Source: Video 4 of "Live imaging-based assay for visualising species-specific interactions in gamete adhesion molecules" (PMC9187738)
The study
The authors put gamete adhesion proteins into motile cultured baby hamster kidney (BHK) cells, which do not spontaneously adhere or fuse with each other, and film the cells to study how such proteins behave. The main pair is IZUMO1, a sperm membrane protein, and JUNO, its egg partner.

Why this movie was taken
It belongs to the tests of the normal mouse pair, made with a constitutive (cytomegalovirus) promoter. Two batches of BHK cells were transfected separately, one with mouse IZUMO1 fused to Venus (green) and one with mouse JUNO carrying mCherry (magenta), then mixed and incubated for 20 h before filming. Where both colours overlap, the merge looks whitish. Untransfected cells carry no label. Single merged panel, spinning-disk confocal, 40x objective, one frame every 6 min for 12 h; the printed clock is h:min from the start of observation. The length of the scale bar is not stated for the movie.

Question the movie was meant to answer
How are the two labelled proteins distributed in the cells over time, and does their distribution differ between cells that touch and cells that do not?

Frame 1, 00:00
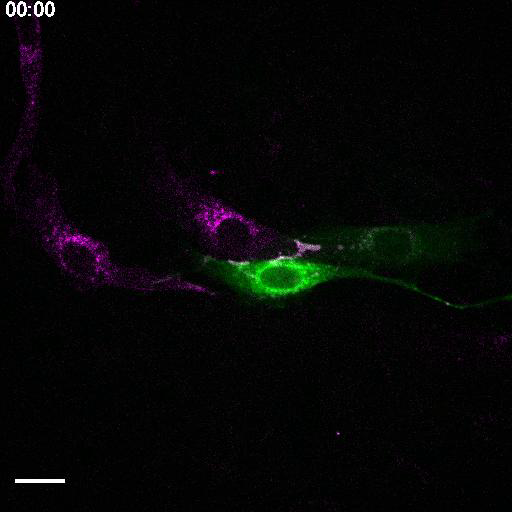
Two batches of BHK fibroblasts are acting as stand-ins for gametes, one displaying sperm IZUMO1, a single-pass transmembrane protein, and the other egg JUNO, which is normally held on the membrane by a GPI anchor. In mammalian fertilization the two bind across the gap between sperm and egg. The bond is known to drive adhesion, not to merge membranes by itself; IZUMO1 alone has, however, been reported to fuse some BHK cells without needing JUNO (PMC9671554), so fusion is worth watching for. BHK cells do not adhere spontaneously, so the movie asks whether binding in trans gathers both proteins where membranes meet.

After 20 h of co-culture, that gathering is already established. A JUNO cell lies against a strongly expressing IZUMO1 cell, and both labels concentrate in a thin line along their shared border, with a thicker patch where the JUNO cell's tip reaches a dimmer IZUMO1 cell. Probably each protein diffuses in its membrane until a partner opposite traps it. Away from contact, both proteins lie mostly around the dark nuclei, probably in ER and Golgi, as expected under a constitutive promoter. The neighbouring JUNO cell, largely apart, shows perinuclear puncta and only a faint doubly labelled streak along its tail. The dim IZUMO1 cell also holds doubly labelled spots, possibly internalised complexes, though one frame cannot show their origin. The cells remain separate, with no sign of fusion.

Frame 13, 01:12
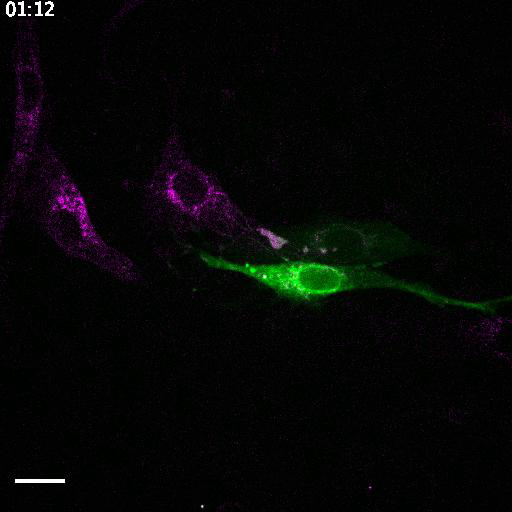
The shared border between the JUNO cell and the bright IZUMO1 cell comes apart, and its doubly labelled line goes with it. As the JUNO cell's body migrates away, the line shortens to a remnant by 00:36 and is essentially gone by 00:48, so this enrichment depends on continued contact and the bond does not stop motile cells from parting. The bright cell meanwhile narrows and gains distinct puncta on the formerly apposed side, some carrying both labels. Probably it internalised bound complexes, pulling JUNO from its partner's membrane (trans-endocytosis), though released JUNO or membrane fragments could also be taken up.

The neighbouring JUNO cell proves to be bound to the bright cell as well. From about 00:24 the streak on its tail continues as a doubly labelled strand to the IZUMO1 cell's rear; this straightens at 00:36–00:42 as the cells separate and breaks by 00:54. A small doubly labelled dot stays on the JUNO tail's tip and specks lie in the gap, so the thread parts along its length, and the tail then withdraws.

The contact with the dimmer IZUMO1 cell holds: its patch compacts while the JUNO cell stretches into a taper with fine strands ending there, suggesting an adhesive tether under traction. The dim cell's doubly labelled spots also persist. No cells fuse.

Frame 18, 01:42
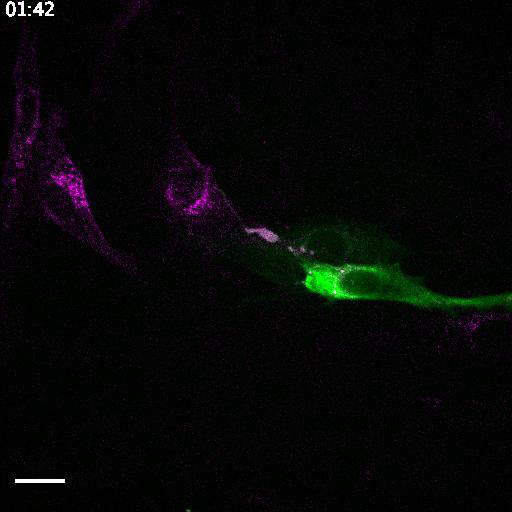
The strongly expressing IZUMO1 cell moves farther from the JUNO cell by pulling in its rear. Its nucleus moves away as the trailing process thins to a strand, then largely collapses into a blunt rear between 01:36 and 01:42, probably through actomyosin contraction and release of rear adhesions. The puncta from that process are drawn toward the cell body, and doubly labelled spots remain beside the nucleus after the broad contact is lost. That favours JUNO carried along in bound complexes, probably in endosomes, though spots on the cell surface are not excluded.

The contact with the dimmer IZUMO1 cell persists. Its patch lengthens into a tail pointing at the JUNO cell, in line with a faint strand along that cell's edge, which fits pulling on the bound membrane. The patch, the dim cell's nucleus and its doubly labelled spots all shift toward the JUNO cell, as if the dim cell moves with its contact. Enrichment stays local, and the JUNO cell keeps its perinuclear pool; there is still no fusion.

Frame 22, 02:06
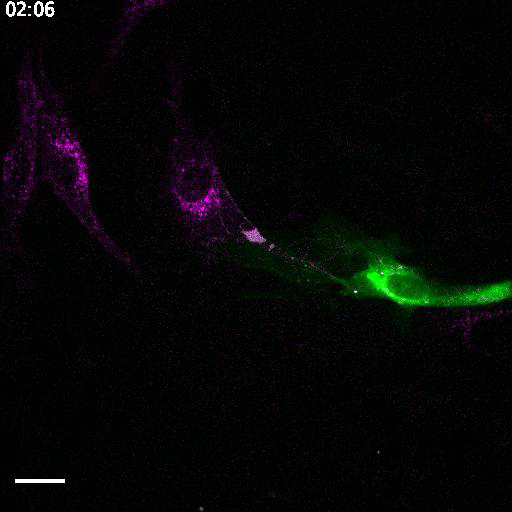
The strongly expressing IZUMO1 cell keeps migrating away but is still tethered. Its blunt rear is drawn into a taper from 01:48 as the nucleus advances, and by 02:06 this thins into a beaded, doubly labelled strand leading back toward the JUNO patch. The spots beside the patch, formerly seen over the dim cell, stretch into that line, so some probably lie on a membrane tether or retraction fibre at the cells' borders rather than in endosomes.

Meanwhile the bright rear mass resolves into IZUMO1-rich globules at 01:54 and then a cluster beside the nucleus, possibly vesicles of recovered membrane. Faint side lamellae spread from this region by 02:06. Doubly labelled spots still travel with the cell.

The dim IZUMO1 cell changes too: from 01:54 its nuclear outline blurs, as if that part lifts out of the focal plane or is overlapped by its bright neighbour, while dim IZUMO1 signal spreads beneath the JUNO cell's tip.

The JUNO patch shortens into a compact, angular plaque, probably under tension along the strands. Two JUNO cells lying side by side show no such enrichment, consistent with a need for IZUMO1 opposite.

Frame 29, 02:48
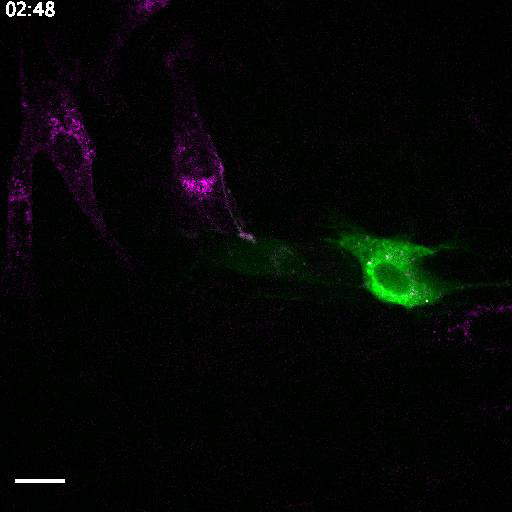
The strongly expressing IZUMO1 cell stops migrating away and reorganises its polarity. The faint lamella on its former rear grows into a broad, IZUMO1-rich protrusion that spreads in two directions, while the long process ahead of the nucleus tapers and withdraws to a thin fibre by 02:48. Probably actin assembly has shifted to the new protrusion as contraction empties the old one. Doubly labelled spots persist throughout, some moving within the cell, which again favours endosomes over fixed surface remnants.

The tether to this cell is lost from about 02:18, presumably by breaking or retracting, yet its beads remain as a row at the edge of the dim IZUMO1 signal until 02:36. That signal strengthens under the JUNO cell's tip and acquires doubly labelled perinuclear spots by 02:48, as the blurred dim area beside the bright cell shrinks. Probably the dim cell has crawled toward and under the JUNO tip, although a second dim cell below is not excluded.

The JUNO patch does not depend on the lost strand, but it shrinks steadily at the dim cell's edge, joined to the JUNO cell by taut strands as that cell narrows and extends a lamella at its opposite end. Probably bound membrane is being peeled away or internalised.

The two neighbouring JUNO cells splay apart without leaving any enriched contact, and no cells fuse.

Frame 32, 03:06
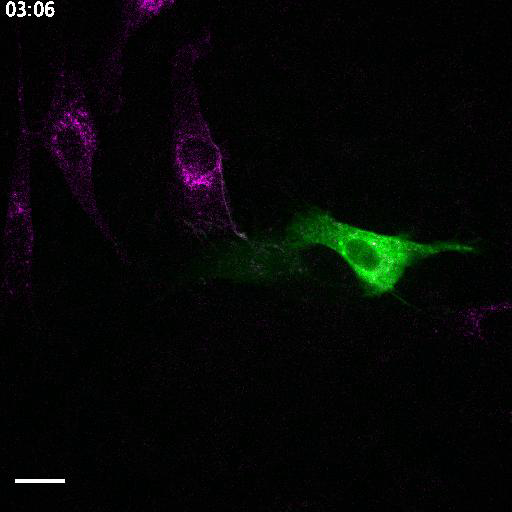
The strongly expressing IZUMO1 cell completes its reversal and migrates back toward the dim IZUMO1 cell and the JUNO cell. Of its two new protrusions, the one facing them wins, broadening into a fan-shaped lamella by 03:06 as the nucleus follows. The opposite arm is drawn out into a narrow process. The old leading process disappears by 02:54, and the cell's former front contracts to a corner with a thin retraction fibre. Probably actin assembly drives the lamella while myosin contracts the rear; nothing here shows that JUNO guides the turn. Doubly labelled spots stay beside the nucleus, and the lamella carries no JUNO enrichment, having not yet reached the JUNO cell.

The dim IZUMO1 cell is now clearly seated beneath the JUNO cell's tip, with doubly labelled spots scattered through its middle and about its emerging nuclear outline.

The JUNO patch shrinks to a small spot, while a taut, doubly labelled strand along that cell's edge becomes clearer and fine strands appear at its base. Complexes are probably spreading along stretched membrane or being internalised, though a focus shift could contribute. The cells remain unfused.

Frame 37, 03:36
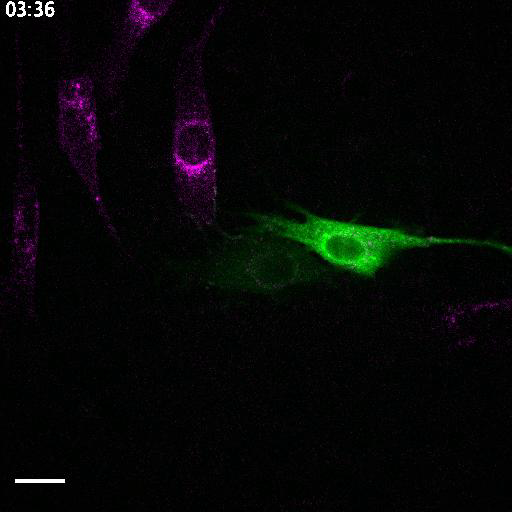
The strongly expressing IZUMO1 cell keeps advancing toward the JUNO cell, but its leading edge changes from a fan into fingers. From 03:18 the lamella splits into tapered projections, probably as actin assembly continues at a few points while the edge between them withdraws. Their tips come close to the JUNO cell but show no joint enrichment, consistent with membrane contact not yet being made. At the opposite end, the narrow process lengthens outward, so it is probably an active protrusion, leaving the cell stretched between two ends.

The JUNO cell draws back its tip. The small patch stretches into a doubly labelled strand toward the dim IZUMO1 cell by 03:18, which thins to a slack, curved thread by 03:36, while the edge line shortens. The adhesion is probably being pulled out and losing tension. Fine doubly labelled spots now outline the dim cell's nucleus, favouring internalised complexes, although a focus shift probably sharpens this ring. No cells fuse.

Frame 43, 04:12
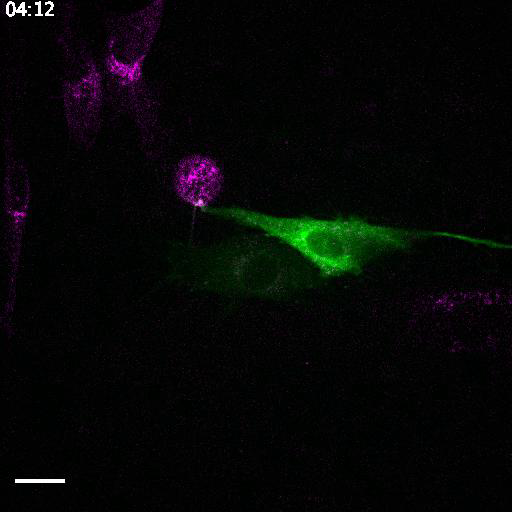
The JUNO cell rounds up, probably to enter mitosis. Between 03:36 and 03:42 the dark nuclear area and its perinuclear rim give way to scattered JUNO puncta, and by about 04:00 the cell is nearly spherical. Nuclear envelope breakdown with Golgi fragmentation would explain the redistribution, and cortical actomyosin with loosened substrate adhesions the shape. The lack of obvious blebbing makes apoptosis less likely, but without a DNA marker detachment or a focal-plane change remains possible. The tip withdrawal I attributed to the adhesion being pulled out may have been the start of this rounding.

The doubly labelled strand to the dim IZUMO1 cell survives, straightening and fading like a retraction fibre. The bright IZUMO1 cell's fingers consolidate into one tapered process that reaches the rounded cell's base by 04:06. The doubly labelled spot there predates its arrival but strengthens by 04:12, suggesting renewed trapping in trans, although retraction may have concentrated older complexes. No fusion is visible.

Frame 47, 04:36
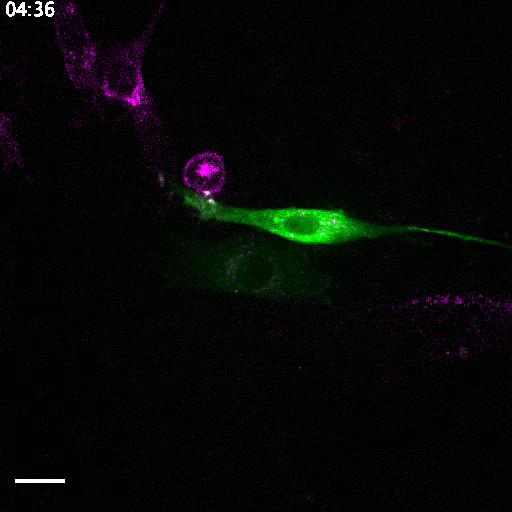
The strongly expressing IZUMO1 cell renews its adhesion to the rounded JUNO cell and crawls beneath its edge. Its pointed process passes the rounded cell by 04:24 and broadens into a lamella, while the doubly labelled spot becomes a short bar along the contact by 04:30. Enrichment growing as the membranes meet supports renewed trapping in trans; by 04:36 it consists of two clumps with fainter, grainy double label spread over the lamella beneath. A separate doubly labelled patch appears ahead of the lamella at 04:30, where the neighbouring JUNO cell's tail reaches it, suggesting a second bond. The IZUMO1 cell's lower corner retracts and its nucleus advances, as if the cell is pulling forward.

The rounded JUNO cell is probably leaving mitosis. Its outline loses about a fifth of its area between 04:18 and 04:24, and the scattered puncta then converge into one compact cluster beside a nucleus-sized dark zone by 04:36, while JUNO sharply lines the cell surface. A Golgi reassembling beside a re-forming nucleus would explain this, with the sister cell lying below the focal plane after division along the optical axis. No furrow or sister is visible yet, and a change of focus could contribute. The strand to the dim cell disappears, and no fusion is visible.

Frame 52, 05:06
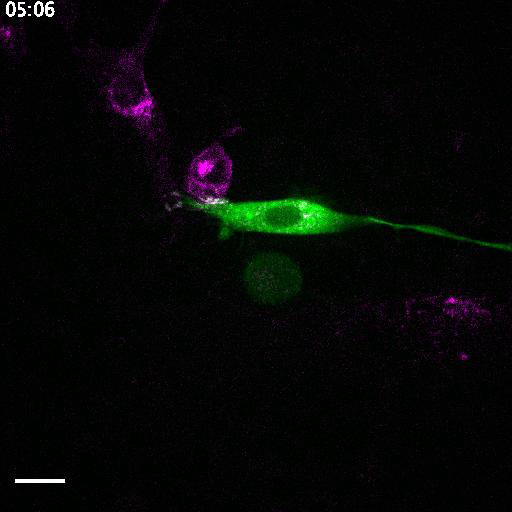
The dim IZUMO1 cell now rounds up, probably entering mitosis. It is still spread at 04:42, draws in its edges with a short tail by 04:48–04:54 as the dark nucleus is lost, and is a disc by 05:06. Its perinuclear doubly labelled spots gather and then scatter inside it, further favouring internalised complexes.

The rounded JUNO cell re-spreads and reveals a second compartment. It elongates from 04:54 and extends a faint process away from the contact, and by 05:06 a smaller JUNO-lined body shows at its base, beneath the cell that holds the Golgi-like cluster and nucleus-like zone. This is probably the sister from a division along the optical axis, now coming into the focal plane.

The contact with the strongly expressing IZUMO1 cell changes geometry. At 04:42–04:54 double label lies as a broad, grainy patch over the lamella under the JUNO cell, as if the membranes meet face-on; by 05:06 it has gathered into a bright bar along the base. The neighbouring JUNO cell's tail carries a doubly labelled streak that reaches the IZUMO1 cell's tip, curls and branches by 05:06, strengthening the case for a second bond. The labels stay segregated elsewhere, with no fusion.

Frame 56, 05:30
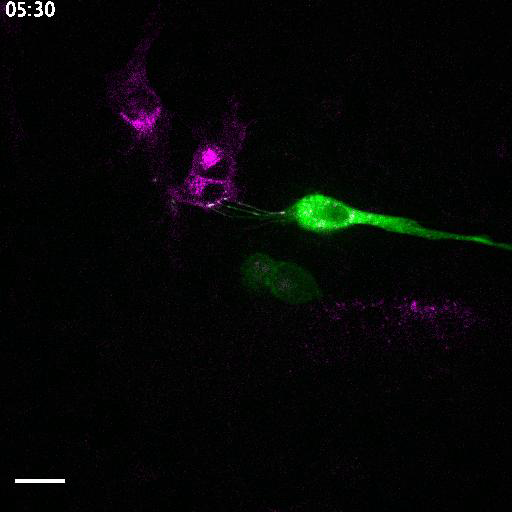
The dim IZUMO1 cell divides, confirming that its rounding was mitotic. A furrow splits it by 05:12, and the daughters become unequal in outline and begin to elongate by 05:30. Doubly labelled spots enter both, as expected if internalised complexes are shared out in endosomes.

The JUNO cell has divided too: from 05:12 a sharp JUNO-lined boundary separates two cells, each with its own nucleus-like dark zone and JUNO cluster.

The strongly expressing IZUMO1 cell reverses again. Its contact bar is long and intact at 05:12, running along the lower JUNO daughter, but by 05:18 the cell pulls back and its front lamella collapses, while the opposite process thickens as the body moves that way. The bar is drawn into doubly labelled threads that lengthen through 05:30, so the bond yields as membrane tethers or retraction fibres rather than parting cleanly. The neighbouring JUNO cell's streak largely disappears from 05:18. No cells fuse.

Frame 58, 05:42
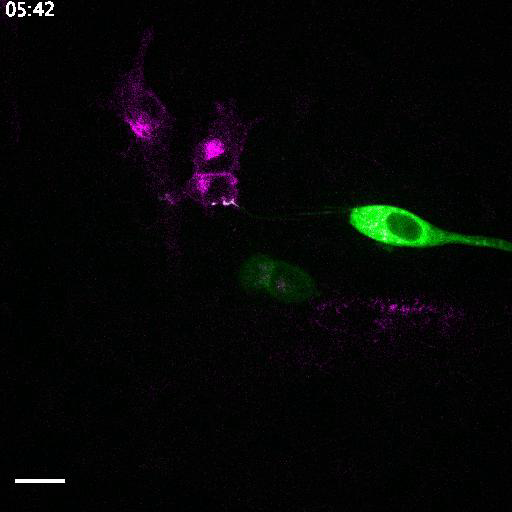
The strongly expressing IZUMO1 cell migrates farther away but leaves its adhesion behind on the lower JUNO daughter. Its nucleus keeps advancing, and its rear narrows to a wedge by 05:36 and then smooths into an oval. The several threads reduce to one or two curved strands at 05:36, which are faint by 05:42 as the distance grows. Next to the JUNO cell the strand carries more IZUMO1 than JUNO, whereas at the anchor JUNO is the stronger label; the thread is therefore probably drawn mainly from the IZUMO1 cell's membrane. Meanwhile the label at the JUNO cell's edge gathers into a short, bright zigzag. Bound complexes probably stay clustered at this anchor while the membrane strands thin, break or retract; a focus shift could also dim them. If the tether parts, IZUMO1-bearing membrane may remain on the JUNO cell, so transfer could run in both directions. The strands' curves argue against uniform high tension, unless they are pinned to the substrate.

The dim cell's daughters stay pressed together rather than spreading, each with a central group of doubly labelled spots. The boundary between the JUNO daughters carries only JUNO. No cells fuse.

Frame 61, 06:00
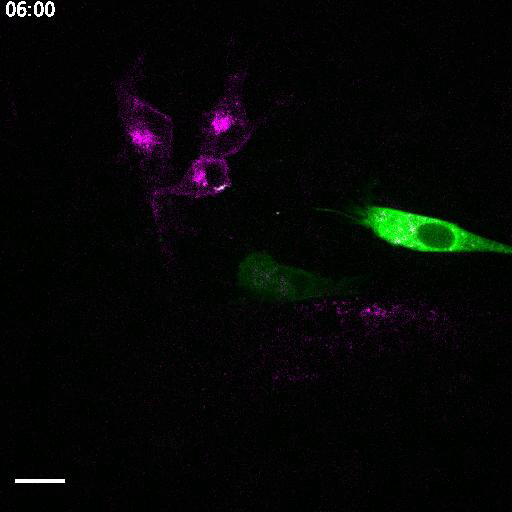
The last tether between the strongly expressing IZUMO1 cell and the lower JUNO daughter gives way between 05:54 and 06:00. Its dimming at 05:42 was therefore not a break. By 06:00 only a short fibre projects from the IZUMO1 cell, with an isolated doubly labelled speck in the gap and a compact doubly labelled bar on the JUNO daughter. The strand probably failed along its length rather than at the adhesion, so IZUMO1-bearing membrane likely stays bound there. The speck may be a severed fragment, though a strand partly out of focus could look similar. Small IZUMO1-bearing lamellae sprout around the tether's base from 05:48, suggesting renewed actin assembly at the rear.

The JUNO daughters begin to separate: their flat boundary narrows as the upper one elongates away, and the lower one extends a process toward the neighbouring JUNO cell without enrichment there. One dim IZUMO1 daughter also re-spreads, forming a taper and thin lamella by 06:00. No cells fuse.

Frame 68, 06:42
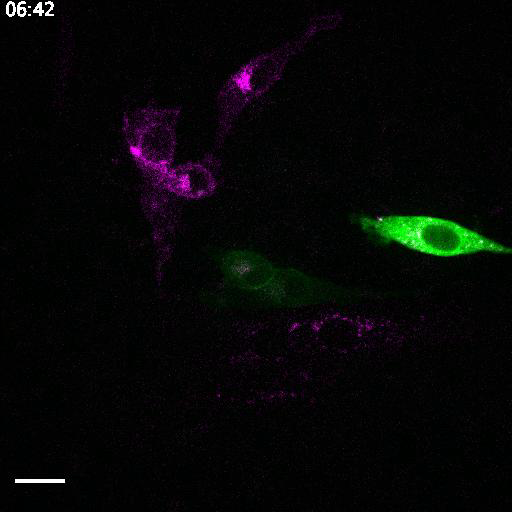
The lower JUNO daughter reels in the broken end of the tether. The doubly labelled speck in the gap does not stay where it was at 06:00 but travels toward this cell in each following frame, about one small nuclear width per 6 min, and lies just outside its edge at 06:18; by 06:24 it is no longer seen separately. It is therefore probably a bead on a retracting thread too thin to see, carrying IZUMO1-bearing membrane to the JUNO cell, although nothing shows whether the two membranes join.

With its IZUMO1 partner gone, the daughter gradually loses the adhesion remnant. Its doubly labelled bar shrinks from 06:06, breaks into dots by 06:36 and is barely detectable by 06:42, so enrichment outlasts the partner but is not maintained without it. Internalisation, shedding or dispersal could explain this; focus probably adds to the flicker.

The upper JUNO daughter migrates away, stretching into a spindle with a thin tail. The lower one makes a brief protrusion near the remnant, then presses against the neighbouring JUNO cell; no doubly labelled line forms there, again consistent with a need for IZUMO1 opposite.

The strongly expressing IZUMO1 cell retracts its fibre, keeping doubly labelled spots. The dim daughters flatten and spread lamellae; in one, such spots gather beside a re-formed nucleus, resembling perinuclear endosomes or lysosomes. No cells fuse.

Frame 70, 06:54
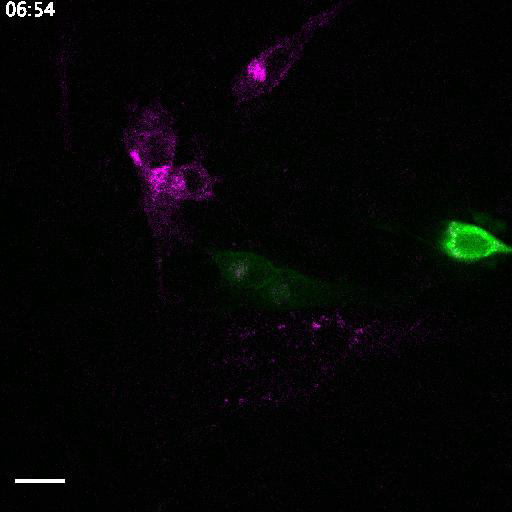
The strongly expressing IZUMO1 cell abruptly pulls in its rear, moving still farther from its former JUNO partner. The rear first loses its ruffles and becomes blunt by 06:48 while the nucleus stays put; by 06:54 it has collapsed around the advancing nucleus, leaving a teardrop cell with a faint trailing fibre. This slow-then-sudden sequence suggests actomyosin tension overcoming the last rear adhesions. Faint lamellae beside the compact body suggest continued migration, though early mitotic rounding is possible. The doubly labelled spot at the rear tip is no longer distinct, but whitish puncta line the shortened rear, so it may have been carried in with the membrane.

The upper JUNO daughter likewise retracts its tail and moves on. The lower one still touches its JUNO neighbour, where a JUNO-only cluster brightens, probably Golgi or overlapping membranes rather than trapping in trans. The dim daughters keep doubly labelled perinuclear spots. A weakly expressing JUNO cell beside them shows only puncta and no joint line, although direct contact is uncertain. No cells fuse.

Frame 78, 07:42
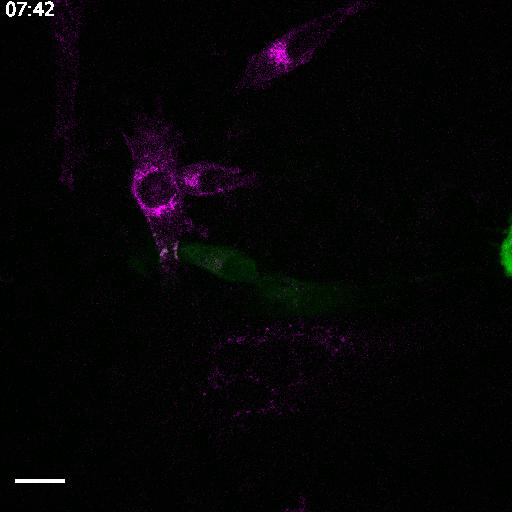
A dim IZUMO1 daughter forms a new adhesion, this time with the neighbouring JUNO cell. From about 07:00 it extends a thin process that reaches the margin of the JUNO cell's tail by 07:06–07:12, where only faint double label shows. The process then thickens, small doubly labelled dots mark its tip by 07:24, and a bright streak has formed by 07:30, so sharp enrichment follows first contact by some 20 min. By 07:42 there are two short streaks, one on each edge of the tail. These are brighter than either label nearby, so trapping in trans explains them better than simple overlap; even weak IZUMO1 expression evidently suffices. Faint IZUMO1 signal beyond the tail suggests that a thin lamella has crossed over or under it.

The JUNO cell's nucleus shifts toward this tail from before the enrichment appears, as its clustered JUNO spreads into a perinuclear ring, so binding need not have caused the move. Beside it, the lower JUNO daughter elongates without a doubly labelled border. The dim daughters draw apart. The strongly expressing IZUMO1 cell keeps migrating and largely leaves view by 07:18, weakening the mitotic-rounding alternative; only its edge is seen later. No fusion is visible.

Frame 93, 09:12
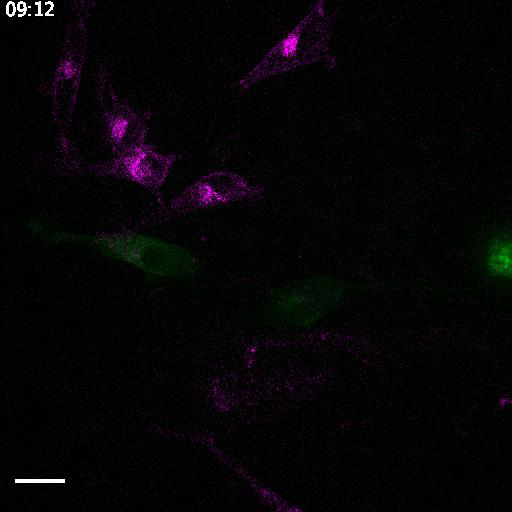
The neighbouring JUNO cell enters mitosis and gives up its new adhesion to the dim IZUMO1 daughter. Its tail narrows from 07:48, gathering the two streaks into one bright doubly labelled patch by 07:54–08:00, probably as contraction loads the bond. By 08:12 the tail has withdrawn, the patch is lost, and the perinuclear JUNO ring has scattered into puncta, as expected from nuclear envelope breakdown and Golgi fragmentation. The cell is spherical by 08:24, has cleaved in two by 08:30, and its daughters re-spread with compact, Golgi-like JUNO clusters by 09:12. This sequence strengthens the mitotic reading of the earlier JUNO rounding. Trans binding evidently does not prevent rounding.

The IZUMO1 daughter migrates away from its sister behind a long process, its doubly labelled spots ahead of the nucleus. Some may be newly internalised complexes, though it carried such spots beforehand. The lower JUNO daughter from the earlier division extends a faint process toward it; by 09:12 diffuse double label lies near that edge, but no sharp contact line. At the border of the view, the strongly expressing IZUMO1 cell, whose edge never quite disappears, becomes a hazy round body from about 08:30, as if it lifts off the focal plane on rounding. JUNO–JUNO contacts remain unenriched, and no cells fuse.

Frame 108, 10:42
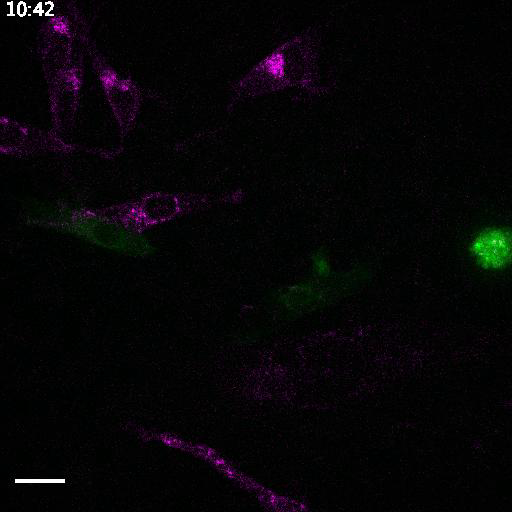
A JUNO daughter from the earlier division climbs alongside the dim IZUMO1 daughter, yet their contact condenses little. Its process reaches that cell's upper edge by 09:24, and its nucleus follows until the bodies lie side by side by 10:42, both shifted the same way. Double label stays mostly grainy where they meet, apart from a short brighter streak on the IZUMO1 cell's edge at about 10:06 and a few brighter spots. Membranes touching face-on with little IZUMO1 to trap JUNO would fit, as would simple overlap in the optical section. From 10:00 the JUNO cell's compact cluster loosens into discrete perinuclear vesicles. These carry mainly JUNO, so Golgi dispersal or endosomal traffic is likelier than uptake of bound complexes.

The recently divided JUNO sisters migrate apart, leaving only a fine JUNO-only link. The other dim IZUMO1 daughter raises a small, brighter protrusion from 10:12. The strongly expressing IZUMO1 cell at the border of the view, almost certainly the one that left, remains spherical and comes into sharper focus from about 09:24. Some two hours without visible cleavage far outlasts the earlier divisions here, suggesting delayed mitosis or detachment. No fusion is visible.

